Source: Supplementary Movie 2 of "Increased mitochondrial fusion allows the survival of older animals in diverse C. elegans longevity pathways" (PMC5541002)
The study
The authors study how insulin signalling and a ubiquitin ligase pathway affect mitochondrial shape in body-wall muscle, and test how physical exertion and lifespan relate to it. To induce exertion, they add M9 buffer to worms on a plate and keep them in liquid.

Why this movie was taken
It documents the behaviour used as the exertion condition. It shows wild-type adult hermaphrodites in M9 buffer solution. Companion movies show wild-type adults on a solid agar surface and daf-16(mu86) mutant adults in M9 buffer. It is a single greyscale view of several whole worms, pale on a dark background. The text says the animals in these assays express mitochondria-targeted GFP in body-wall muscle, but whether the brightness here is GFP fluorescence is not stated. The file has 40 frames with no printed clock; frame interval, playback speed and scale are not given.

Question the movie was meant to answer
How do wild-type adult worms move when in liquid: what body shapes do they take, and how do these and their positions change over time?

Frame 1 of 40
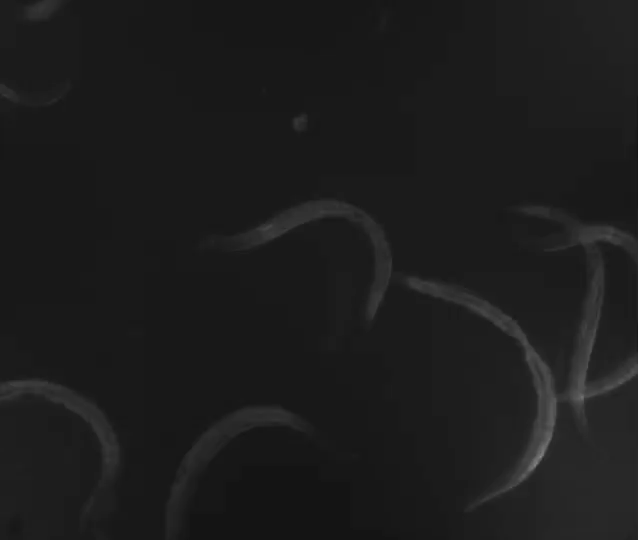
Each adult worm is a pressurised tube bent by its own muscle. Body-wall muscle cells line the cuticle in four lengthwise bands, two dorsal and two ventral. From other work, cholinergic motor neurons contract one side while GABAergic neurons relax the other, so bends form in the dorsoventral plane and travel along the body, sustained by mitochondrial ATP. On agar, this produces a crawl with short, S-shaped waves. In thin liquid, stretch-sensitive motor circuits meet less resistance, and worms normally switch to faster swimming with longer waves. The movie tests whether wild-type adults in M9 swim this way, as the exertion meant to load these muscles.

Most bodies here are already in long, shallow bends: several form a single C-like arc, while the central animal adds a counter-bend toward one end. Muscle along one side is therefore probably shortened over much of the body at once, as in swimming. The arcs differ between neighbours, suggesting that each worm is at its own phase of the stroke. Faint, smeared tips could reflect fast-moving ends, or ends out of focus. Lengthwise pale streaks would suit GFP-labelled muscle bands, but the signal's source is unconfirmed. One frame cannot show rhythm, speed or wave direction.

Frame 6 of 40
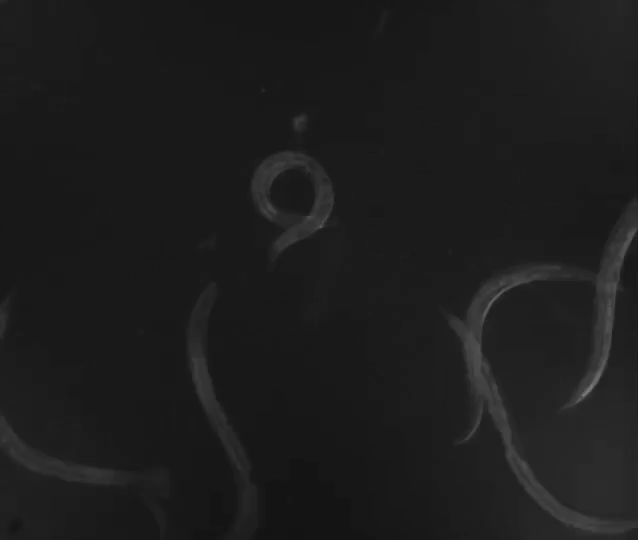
The worms are swimming by swinging each bend over to the opposite side of the body, so the dorsal and ventral muscle bands are taking turns to shorten. The animal at the lower left shows this best: its arch flattens, reverses into a trough, then returns, and similar shapes recur about every three frames. Sampling this coarse could hide extra strokes, so neither the true beat rate nor the wave direction can be read. The neighbours bend out of step, as expected if each worm's own motor circuit sets its rhythm.

The central worm reverses from arch to trough and back to arch, but then does not reverse again. Its bend deepens into a loop, and the two ends now cross in a closed coil. Probably muscle along one side stayed shortened while the opposing side stayed relaxed, as in the deep omega-like turns known from other work. The worm has shifted little, so strong bending has so far gained it little net travel.

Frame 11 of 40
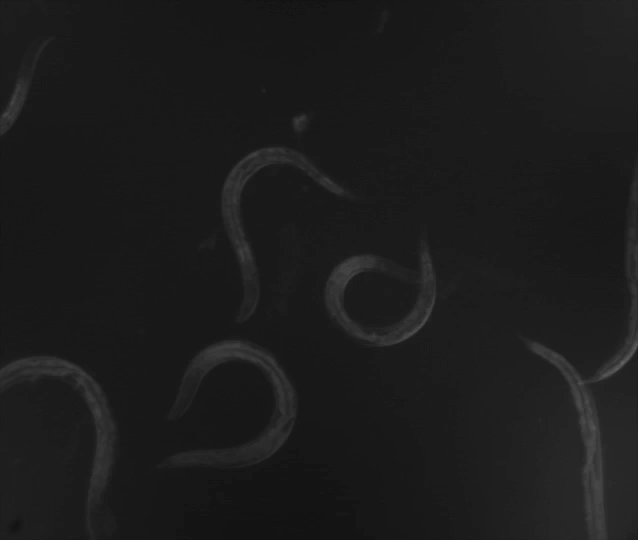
The coiled central worm has released its turn and resumed swimming, so its one-sided contraction was a transient manoeuvre rather than a seizure of the muscle. It stays closed for one further frame, then opens into a shallow S, and its bends swing from side to side again. Probably the opposing muscle was re-excited while inhibition let the shortened side lengthen. A second worm, which has come in from the right, flips between arch and trough and then curls until its head reaches its own tail, so deep bending is not peculiar to one animal.

This second worm also gains more than a third of a body length, its blunter, probably head end leading, so swimming can produce net travel while the central worm stays near its starting place. In the lower-middle worm, a bend near the blunt end seems to shift toward mid-body as it deepens into a C, which would fit a head-to-tail wave, though strokes may be missed between frames. The lower-left worm's three-frame recurrence loosens when it holds its arch for two frames.

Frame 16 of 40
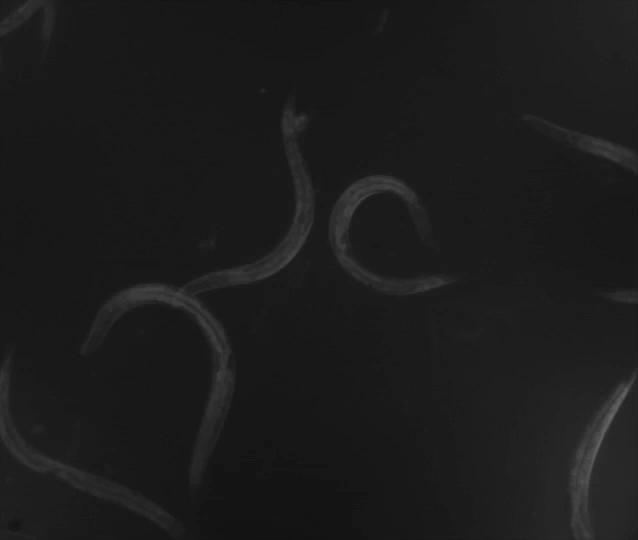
The swimmers keep alternating dorsal and ventral contraction, and the second worm, whose body curled last time, now gives a hint of which muscle is which. Its loop tightens until the ends cross, then springs open and reverses into an arch for two frames before it curls again. The coil turns the animal: it comes out facing about 70 degrees away from its heading before the coil. A small mid-body bump, probably the vulva, lies on the inside of both curls. If so, ventral muscle shortened both times and dorsal muscle in the arch between, and the turn was toward the ventral side. Other work on crawling worms finds deep coils mostly ventral (PMC5030097), but one animal cannot show a bias here.

The lower-middle worm also swaps sides, from C to opposite C and back to an arch, and ends about a fifth of a body length farther on, blunt end first, so it too gains ground. The central worm stays nearly in place. Its ends meet or overlap both neighbours' bodies, yet all keep bending, so close encounters do not visibly halt the motor rhythm. No sustained slowing appears, so these frames give no sign of fatigue.

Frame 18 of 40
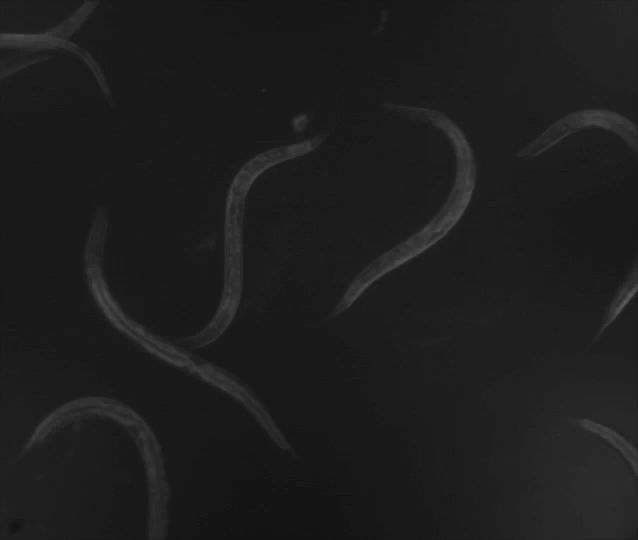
The worms now give their clearest evidence yet of a bending wave that travels from head to tail, as in forward swimming. In three animals the probable head, the blunter end, switches sides while the tapered tail still holds the earlier bend. The lower-middle worm first unbends its head end, then curves it the opposite way, leaving a remnant arch near the tail. The second worm springs out of its curl in the same order, and the central worm takes up an S with a new bend at its lower, probable head end. Motor neurons along the body are probably activating dorsal and ventral muscle in sequence, with stretch helping to pass each bend backward. Strokes missed between frames could still mimic this direction.

A faint notch on the second worm, perhaps the vulva, now lies outside the bend, which would fit ventral muscle lengthening while dorsal muscle shortens. The central worm also drifts slightly, head end leading.

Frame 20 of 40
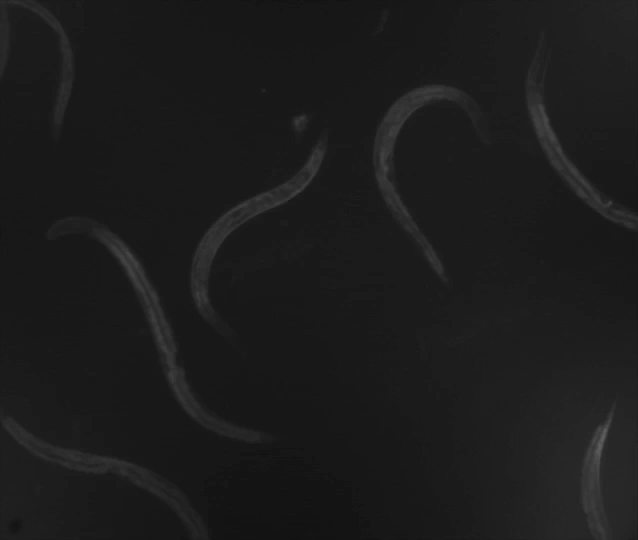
The worms now pass whole bends backward, the pattern expected if motor neurons recruit dorsal and ventral muscle in head-to-tail order. The lower-middle worm shows it best: its trough sits in the front half, deepens around mid-body, then lies in the tail third while the head hooks the opposite way. The central worm's bend likewise passes from head end to tail as the head swings across. Two animals sharing this order strengthen the case for forward waves, though missed strokes remain possible. Lower-middle gains only a little ground, head first.

The second worm begins a counter-bend at its head, then reverses fully into an arch. Its mid-body bump, if the vulva, is back on the inside, so ventral muscle is probably the shortened side.

A dim front section precedes a brighter body in several worms. It could be the pharynx region with intestine behind it, supporting head identity and suggesting that gut contributes some of the pale signal, although focus could also dim these ends.

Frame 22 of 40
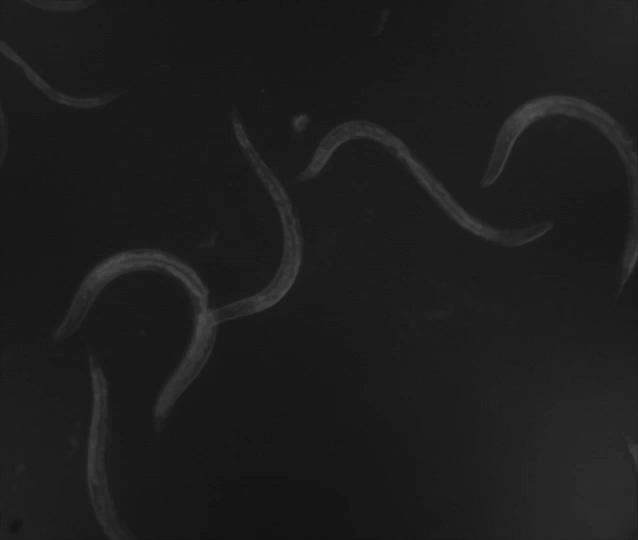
The worms keep passing bends backward, so motor neurons are probably still recruiting muscle in head-to-tail order. In the lower-middle worm, the head hook becomes a deep front-half arch and then spreads past mid-body; the tail loses its opposite bend last and joins the C. The central worm likewise bends its head end first, and the tail swings across later. That head end comes up against the lower-middle worm's mid-body, touching or crossing it. Nose touch can trigger backing in other work (PMC2729924), but neither animal shows a reversal here.

The second worm closes into a ring for one frame, then opens into an S, so this coil too is brief and its one-sided contraction fully reversible. It also serves as a turn: the probable head now points roughly opposite to its direction before the first coil. The worm at the right edge swings its front half from one side into a deep arch. A small bump, perhaps its vulva, first lies on the concave side, then faces the convex side of the new front bend, suggesting a switch from ventral to dorsal shortening.

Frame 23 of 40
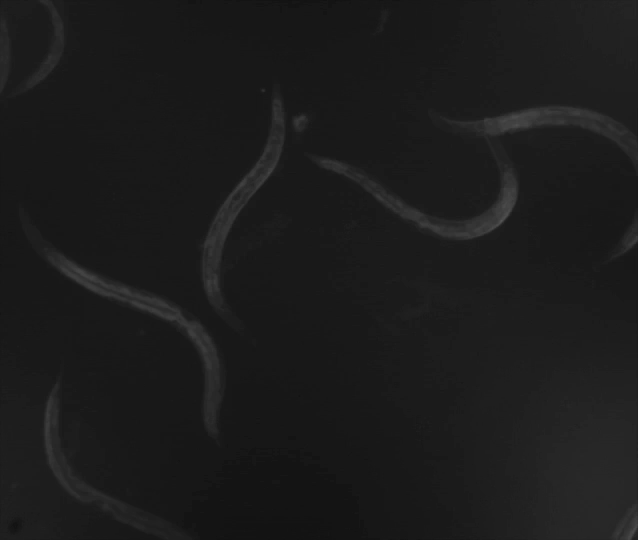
The worms keep sending bends from head to tail: muscle at the head has already switched sides while muscle farther back still holds the previous bend. The lower-middle worm swings its probable head end out of the deep arch into a shallow opposite curve, leaving the arch only in its rear half. The central worm does likewise: its old bend now lies toward the tail, the front half bows the other way, and the head lifts clear of its neighbour. That encounter was therefore brief and provoked no visible backing. A small bump near mid-body, possibly the vulva, sits on the outside of the new bend, which would mean dorsal shortening there.

The second worm's shallow end trough deepens into a hook as the bend at its other end flattens. If the dim, hooked end is its head, this too is a backward-moving wave. That head now meets or overlaps the front of the right-edge worm, which is itself uncurling from its arch. Strokes remain large, with no sign of fatigue.

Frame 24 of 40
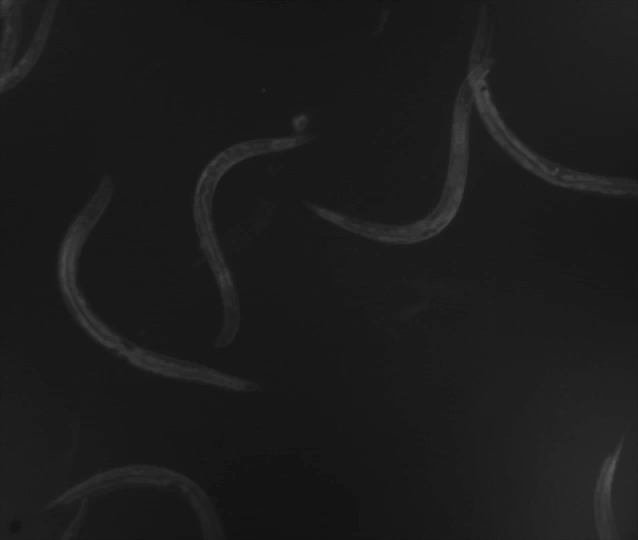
The wave of dorsoventral contraction keeps moving backward, and the second worm now strengthens that reading. Its deep hook has opened near the dim, probable head end, and the tightest bend now lies around mid-body, so muscle behind is probably shortening as muscle in front relaxes. In the central worm, the front-half bend has likewise moved into the tail half, replacing the bend there, while the head hooks the opposite way. The lower-middle worm's front curve deepens and spreads rearward into one long C, and its rear arch is gone. A missed stroke could still mimic these shifts.

The right-edge worm reverses fully from arch to trough. Its small mid-body projection, probably the vulva, now lies on the concave side, so ventral muscle has probably taken over from the dorsal muscle shortened earlier. Its front still crosses or touches the second worm's, yet both complete large bends, so the encounter visibly halts neither motor rhythm.

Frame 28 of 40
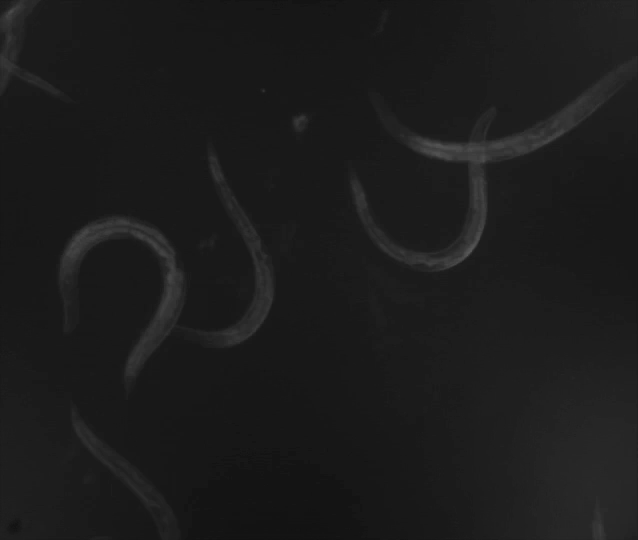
The motor circuits complete another cycle of head-to-tail bending, shown most fully by the two crossing worms. The right-edge worm swings from trough to arch. Its probable vulva, previously on the concave side, now faces the outside of the arch, so dorsal muscle has probably taken over. The arch then deepens along the body and lingers behind while the head swings back, until the whole worm forms a trough again. The second worm likewise retains an arch toward its tail while its head hooks the opposite way, then settles into a deep U. Both keep swimming although their bodies overlap.

The central worm nearly repeats its shapes every three frames. The lower-middle worm is slower: its arch starts at the head, then deepens and spreads toward the tail over three frames, and such arches have been returning only about every five to six frames. Neighbours in the same liquid thus beat at rates differing almost twofold, so each worm's motor circuit keeps its own timing. The right-edge worm's head end advances, while the central worm gains little ground. Bends remain large, without visible fatigue.

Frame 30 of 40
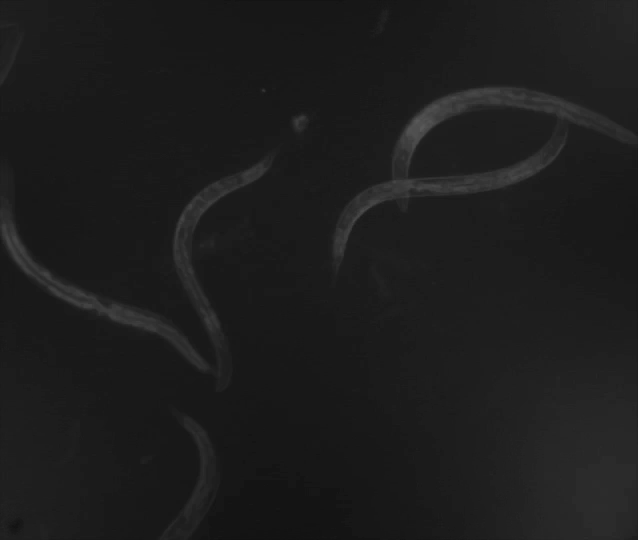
The worms carry their bends backward once more, with muscle behind the head probably recruited before muscle farther back. The right-edge worm shows two stages: its trough deepens toward the rear as the dim head hooks the opposite way, and then that hook has become an arch reaching back over much of the body. In the second worm, the U gives way to an arch in the front half, with a slight trough left at the tail; the arch then sits toward the tail while the head curves back.

The lower-middle worm opens its arch from the head end. The tail keeps the bend longest, while the front takes up a trough and passes partly out of view. Much of this shift is uncoiling, so net travel is unclear.

The central worm moves its bends on by about a third of a cycle per frame, always toward the tail, so its wave direction is fairly secure unless whole cycles are missed. The second worm advances unevenly here, by nearly half a cycle in the last frame, so its direction at this step is less certain. Crossing neighbours again keep bending, without visible fatigue.

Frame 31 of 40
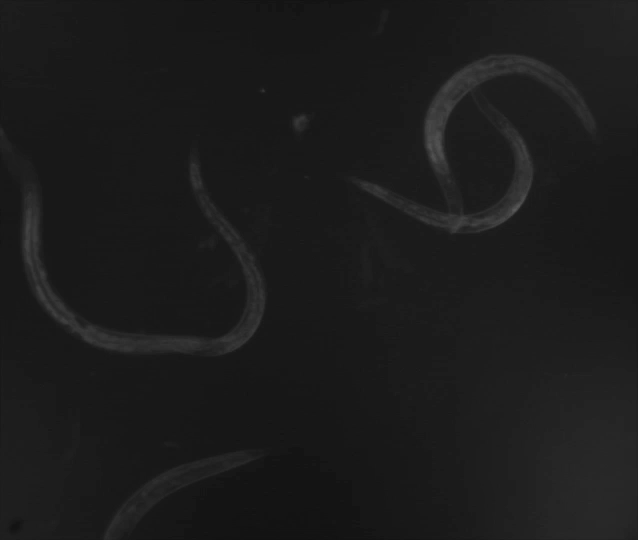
The motor circuits push the bends of frame 30 on toward the tails, so the earlier head-to-tail reading now holds in several worms over a single interval. The second worm shows it best. Its front trough deepens and settles around mid-body, its tail loses the remaining arch, and the dim head straightens out of the bend. Muscle on one side is probably being recruited farther back while muscle near the head relaxes for the next stroke. The right-edge worm's arch likewise tightens and takes in the tail, while its front straightens.

The lower-middle worm's trough lies mid-body, its tail arch has gone, and its head end begins a slight opposite curve. The central worm's small head hook has become a deep front-half bend, though its rapid side-switching leaves this less certain. Its dim head end appears to overlap the lower-middle worm's tail, so what looks like one long U is probably two animals. Strokes stay large, without visible fatigue.

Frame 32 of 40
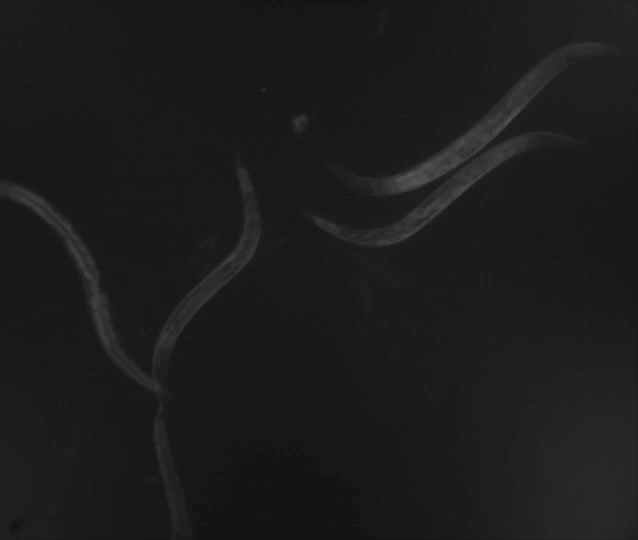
The wave of muscle shortening advances by about a quarter to a third of a cycle, and in all four well-seen swimmers each old bend now lies toward the tail, while the head end has taken the opposite curve. The right-edge worm keeps its arch only near the tail as its dim head turns into a trough. The second worm has passed its mid-body trough to the tail and formed a head arch. Opposing muscle is therefore probably being recruited at the front before the rear has relaxed.

These two worms have uncrossed and lie side by side, head to tail, in matching S shapes. Other work finds that close contact can synchronise swimmers, but one match could be chance.

The central worm's bend also moves tailward, and a visible gap confirms that the long U was two animals. Its head end now meets the lower-middle worm's tail. That worm's probable vulva sits between its two bends, so it says little about which side is shortened.

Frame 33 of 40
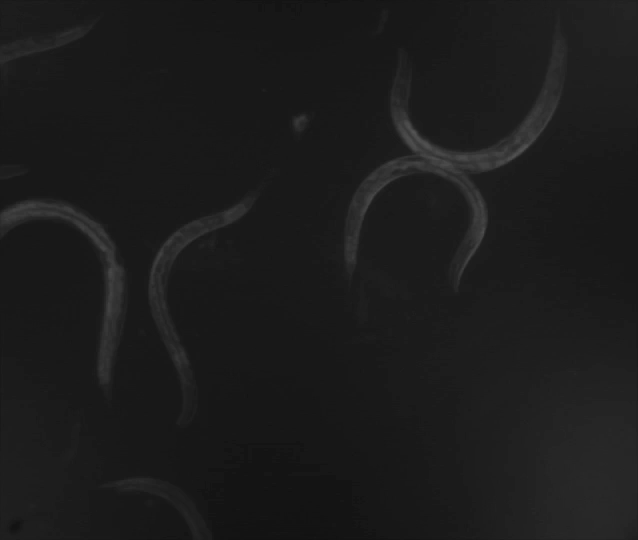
The swimmers carry the wave of frame 32 on by another quarter to third of a cycle: the bend that started at each head has spread back along the body and replaced the old tail bend. The right-edge worm's head trough is now a deep U, and the second worm's head arch takes in its tail while the head begins to hook the other way. These two animals lie head to tail, so waves running backward along each travel in opposite directions. Their bodies now bow apart, meeting only at mid-body. This is still the same stage of the cycle in each animal, because matched bends in a head-to-tail pair appear as mirror images, so they remain in step for now.

The central worm's head bend has reached mid-body as its head hooks oppositely, now clear of the lower-middle worm's tail, with no visible backing. That tail has joined a long arch, with the probable vulva on its outside, so dorsal muscle is probably shortened there. Parts of other worms appear at the edges. Strokes remain large, without visible fatigue.

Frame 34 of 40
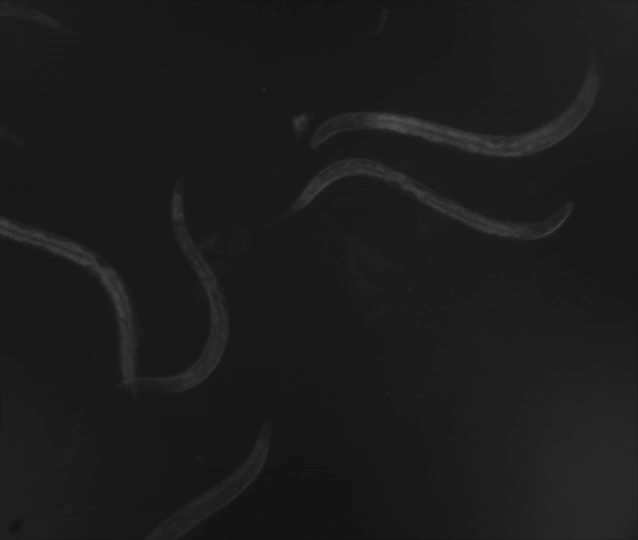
The motor circuits carry the wave about another quarter-cycle tailward: muscle near the head has switched sides while muscle farther back still holds the previous bend. The right-edge worm's U now lies toward its tail as its dim head arches over. A small mid-body feature on the trough's concave side, perhaps the vulva, would again suggest ventral shortening there. The second worm's arch likewise moves to its tail half while its head curls into a trough.

These two have drawn apart into matching S shapes again, each reversed from frame 32, so they have kept similar timing over about half a cycle. Contact, hydrodynamic interaction or a shared beat rate could explain this, but two matches cannot separate them from chance.

The central worm's head bend deepens through the front half, bringing its head back onto the lower-middle worm's tail. The lower-middle worm straightens in front while its rear stays curved. A fifth animal swings its visible end across. None visibly tires.

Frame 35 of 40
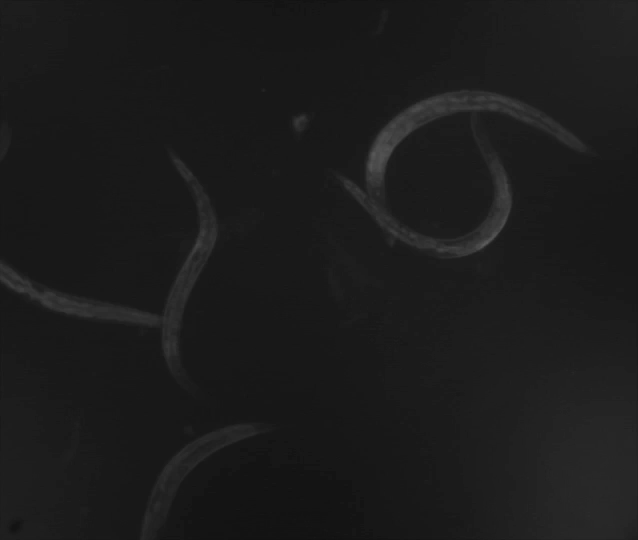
The motor circuits carry each wave on by about another quarter to third of a cycle, so muscle along most of the body has now joined the side first recruited at the head. The right-edge worm's head arch has spread back until its tail trough is gone. The second worm's head trough has deepened to mid-body as its tail arch unbends and its head begins to straighten, probably as front muscle relaxes for the next bend.

What looks like one ring is these two animals: the right-edge worm's dim head crosses the second worm's rear, while the second worm's head reaches the other's mid-body. Both bow outward, the reverse of frame 33, so their similar timing has now lasted about three-quarters of a cycle, though equal beat rates could explain it.

The central worm's bend moves tailward as its head swings oppositely. The lower-middle worm's rear unbends, sweeping its tail against the central worm. The fifth animal also reverses its bend. Contact again halts no visible swimming.

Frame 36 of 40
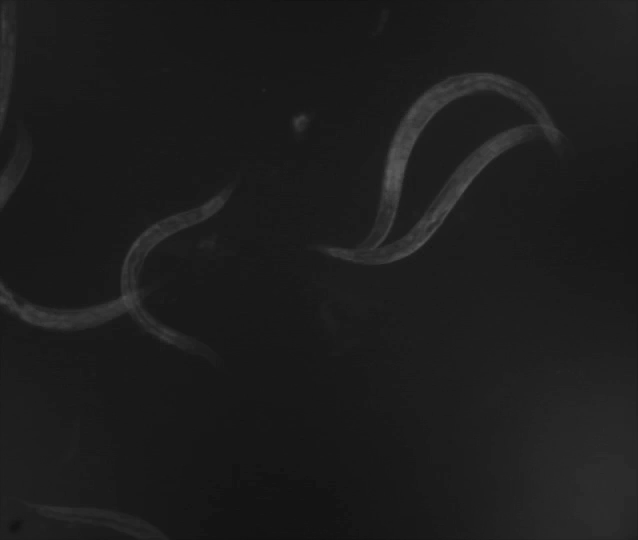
The right-edge and second worms have moved their waves on again, completing about a full cycle since frame 32, so rear muscle now holds the bend that front muscle has already begun to reverse. The right-edge worm's arch lies toward its tail while its dim head turns the other way. The second worm has passed its trough to the rear and taken up a head arch. Each head now overlaps the other's tail.

Both have returned to the matching S shapes of frame 32, with frame 34 reversed between. Dorsal and ventral muscle have thus completed about one apparent cycle in four frames, with the pair in step throughout. This makes a chance match less likely, though missed strokes or equal beat rates remain possible, and coupling is unproven.

The central worm's head bend has spread into a deep mid-body C, leaving a slight opposite curve at its tail. The lower-middle worm's tail now crosses that C as its own trough deepens, again without visible arrest or fatigue.

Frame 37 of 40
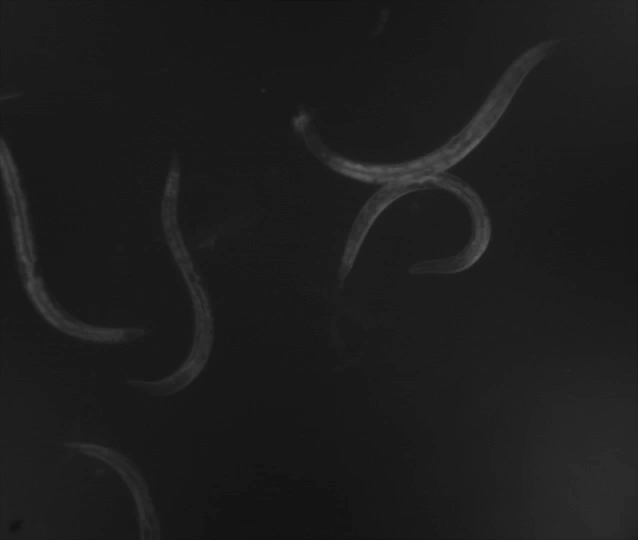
The right-edge and second worms have gone on by about another quarter to third of a cycle and are back in the configuration of frame 33, so the four-frame repeat now holds at a second phase of the cycle. The right-edge worm's front bend has spread into a U through its front half and mid-body, leaving only a slight arch at the tail. The second worm's head arch now takes in its tail and curls most tightly in the front half. Probably rear muscle has joined the side first recruited at the head. The pair again bow apart and meet at mid-body, still in step, but equal beat rates would give the same result.

The central worm's head end has swung to the opposite side while its tail half keeps a weak remnant of the old C, again fitting head-to-tail recruitment. The lower-middle worm has swept its tail clear and deepened its trough, with a small bump, perhaps the vulva, on the inside, suggesting ventral shortening. The fifth animal's visible end also curves more strongly. Strokes remain large, without visible fatigue.

